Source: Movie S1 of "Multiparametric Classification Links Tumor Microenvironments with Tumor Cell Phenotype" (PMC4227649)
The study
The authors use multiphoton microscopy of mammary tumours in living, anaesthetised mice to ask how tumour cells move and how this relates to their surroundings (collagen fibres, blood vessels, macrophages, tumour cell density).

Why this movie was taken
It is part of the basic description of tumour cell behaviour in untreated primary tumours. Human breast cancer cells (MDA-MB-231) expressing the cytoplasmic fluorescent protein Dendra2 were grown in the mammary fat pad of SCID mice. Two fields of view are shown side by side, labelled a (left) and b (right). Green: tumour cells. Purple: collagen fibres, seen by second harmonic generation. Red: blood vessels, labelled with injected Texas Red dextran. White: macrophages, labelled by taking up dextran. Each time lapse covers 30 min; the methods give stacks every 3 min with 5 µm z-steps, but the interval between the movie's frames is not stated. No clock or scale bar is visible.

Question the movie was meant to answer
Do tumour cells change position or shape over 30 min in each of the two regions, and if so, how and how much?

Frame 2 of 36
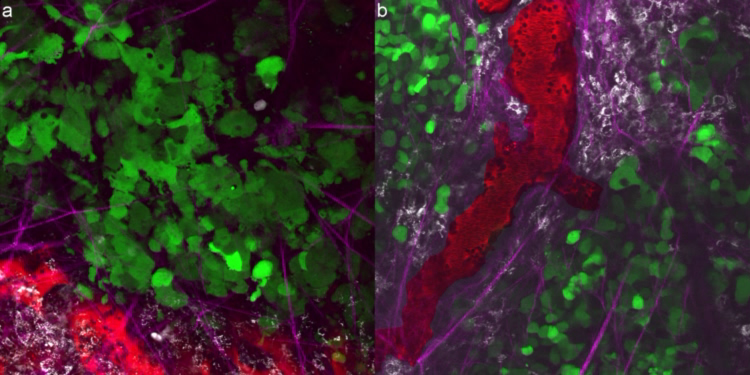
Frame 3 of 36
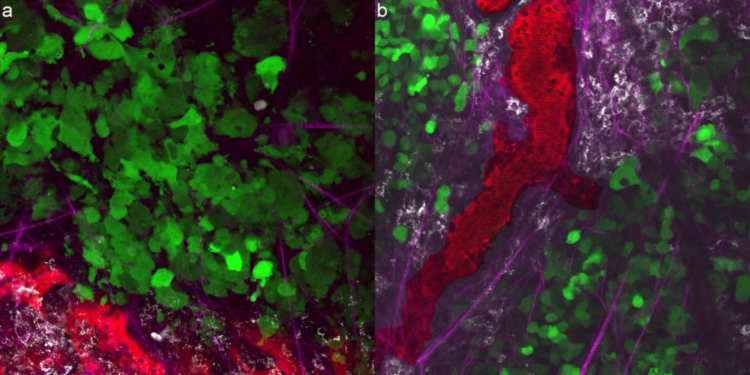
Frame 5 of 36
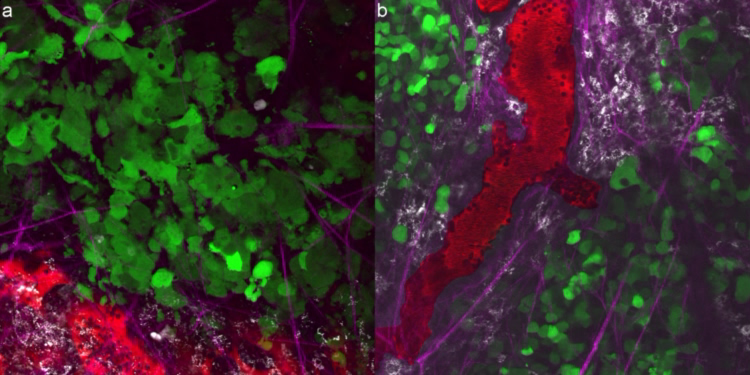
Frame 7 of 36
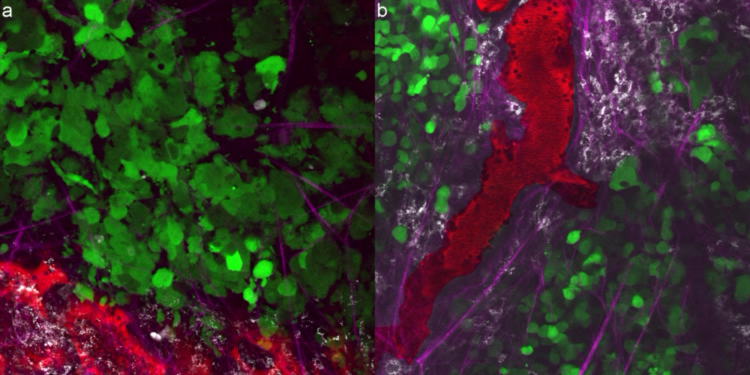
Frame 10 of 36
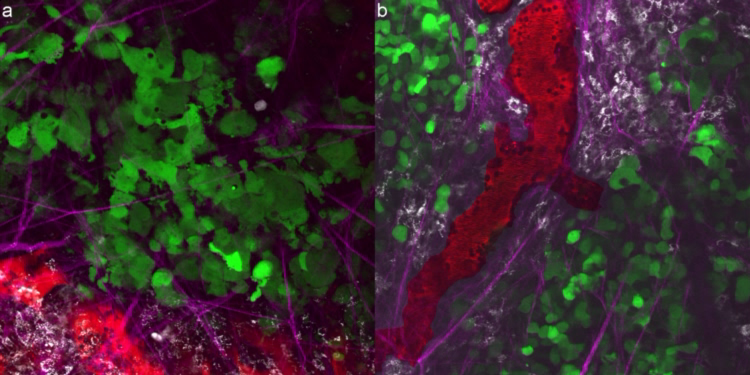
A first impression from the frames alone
One tumour cell goes from separate lobes to a fused mass, then to a directed process, without its body travelling. Seen: small Dendra2 lobes swell (frames 3-5), fuse (about frame 6) and send a tapering process toward the vessel and macrophage zone (frames 7-9), while the body behind becomes smaller. The swelling starts, and the process extends in frames 7-9, while nearby collagen is steady, so depth drift does not explain everything. Known: cells can move by contraction-driven blebs or actin-driven protrusions, and can switch between them. Inference: this could be bleb-to-process conversion, or cytoplasm moved into a leading process before the cell body follows. Fragmentation of a dying cell, or two overlapping cells, remain possible. Most neighbours in the same surroundings stay inert.

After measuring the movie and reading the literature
A crawling tumour cell: lobe, then thin process
In a living mouse breast tumour, bright tumour-cell material appeared as a rounded lobe below a still round cell and then sent out a thin process, which is most likely one instance of the fast crawling that the authors already mapped.

One event in one field supports this finding: the movie holds nine distinct frames, looped four times. No z-stack, nuclear, actin, myosin or death marker is available, so neither a bleb-to-process switch nor single-cell identity can be tested. One test that could be run, whether the body empties into the process, came out against it.

What is seen is real but differs from the first description. A bright strand hangs below a round cell. At frame 4 a new lobe appears on its left; by frames 5 and 6 it has grown and merges, in projection, with the strand. At frame 7 a thin process shows at its lower edge and is longer at frame 8. At frame 9 the process does not grow further, but a dim patch lights up beyond its tip.

The focus moves during the movie, and the process first shows across a focus step. Yet frames with closely matched collagen (2 and 5, 3 and 4, 7 and 8) still differ at this spot. Its signal rises 175% from frame 3 to 6, and none of 61 control spots gains more than 11%. The spot has the field's largest gain in 9 of 11 frame pairs tested. Focus alone does not explain the lobe.

The claim that the body shrinks as the process grows fails. Its late loss, 15%, is matched or exceeded by 5 of 61 control spots, and the still round cell loses 10%. During the main growth of the process the body hardly changes. An earlier balance in my measurements depended on the box chosen.

The paper already plots this event. Fig 1B paints the lobe, the process and a rounded end beyond it as a 30 min fast-locomotion track, possibly using neighbouring sections, as Methods allow. Methods describe a front that extends, then centre, then rear. Movement of the body centre is not shown in these frames (about 2 px), perhaps because they stop early.

Blunt lobes are visible on fast cells in 2 of 3 other movies, S4a and S5b, but the full order in 0 of 3. Fig 3 reports that fast cells follow collagen and are independent of vessels, so 'toward the vessel' is a description only. Apoptosis is practically absent in fast areas of other fields, which makes fragmentation unlikely but not excluded here.

Amoeboid and bleb-led tumour-cell movement is known. The likely answer is an ordinary fast cell caught mid-step, with overlapping cells the main rival. Only the intermediate order of shapes is left as new, seen once.

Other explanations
1. Two or more overlapping cells (about 15%). For: new lobe and old strand are separate at frame 4, the strand fades as the lobe stays; body and process signals do not balance. Against: similar brightness and contact, but no boundary can be resolved. Untested without z-stack or nuclei.
2. Bleb-to-process switch within one cell (about 7%). For: rounded lobes precede a thin process. Against: section signal nearly triples, so lobes are not simply inflated from the visible strand; blebs normally live seconds to about a minute or two (established knowledge) and the frames are minutes apart. No reporter: untested.
3. Dying cell fragmenting (about 4%). For: beaded lobes at frames 1-3. Against: material merges and extends; in the paper apoptosis is practically absent in fast areas (Fig S9C; Fig S10D). Those are other fields, so this cell is untested.
4. Depth drift alone (about 4%). For: focus steps at 1→2, 2→3, 6→7, and the body's late loss is within the control range. Against: depth-matched pairs and 61 control spots.

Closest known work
Nearest: PMC4227649 (opened), the same event plotted as a 30 min fast-locomotion track; what is left is only the order in between (new lobe, apparent merging, process).
PMC8423822 (opened, passages): melanoma cells in channels combine protrusive fronts with blebs, and the introduction cites intravital reports of leader-bleb migration in tumours; in vitro, other cell type.
PMC6370915 (opened, passages): cites intravital work, in melanoma and breast xenografts, in which amoeboid migration is favoured at invasive fronts; no lobe-to-process time course in the passages read.
PMC6176993 (opened, passages): intravital breast cancer invasion; detached and tip cells have more frequent large protrusions than bulk cells.
PMC9337749 (opened, passages): bleb review; lists Bergert 2012 on rapid bleb-lamellipodium transitions, not opened.

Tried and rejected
Body emptying into the process: my first mass balance suggested it; a box without the right neighbour and 61 control spots removed it. Depth drift as sole cause: rejected for the lobe, weaker for process onset. Round cell as donor: no area loss in frames 3-8 but its box signal falls 10% over 6→9 and its pixels are partly clipped, so a small loss could hide. Loops as repeats: rejected. S4a front position and S5b left-arm area were unusable because labels and background crossed the threshold.

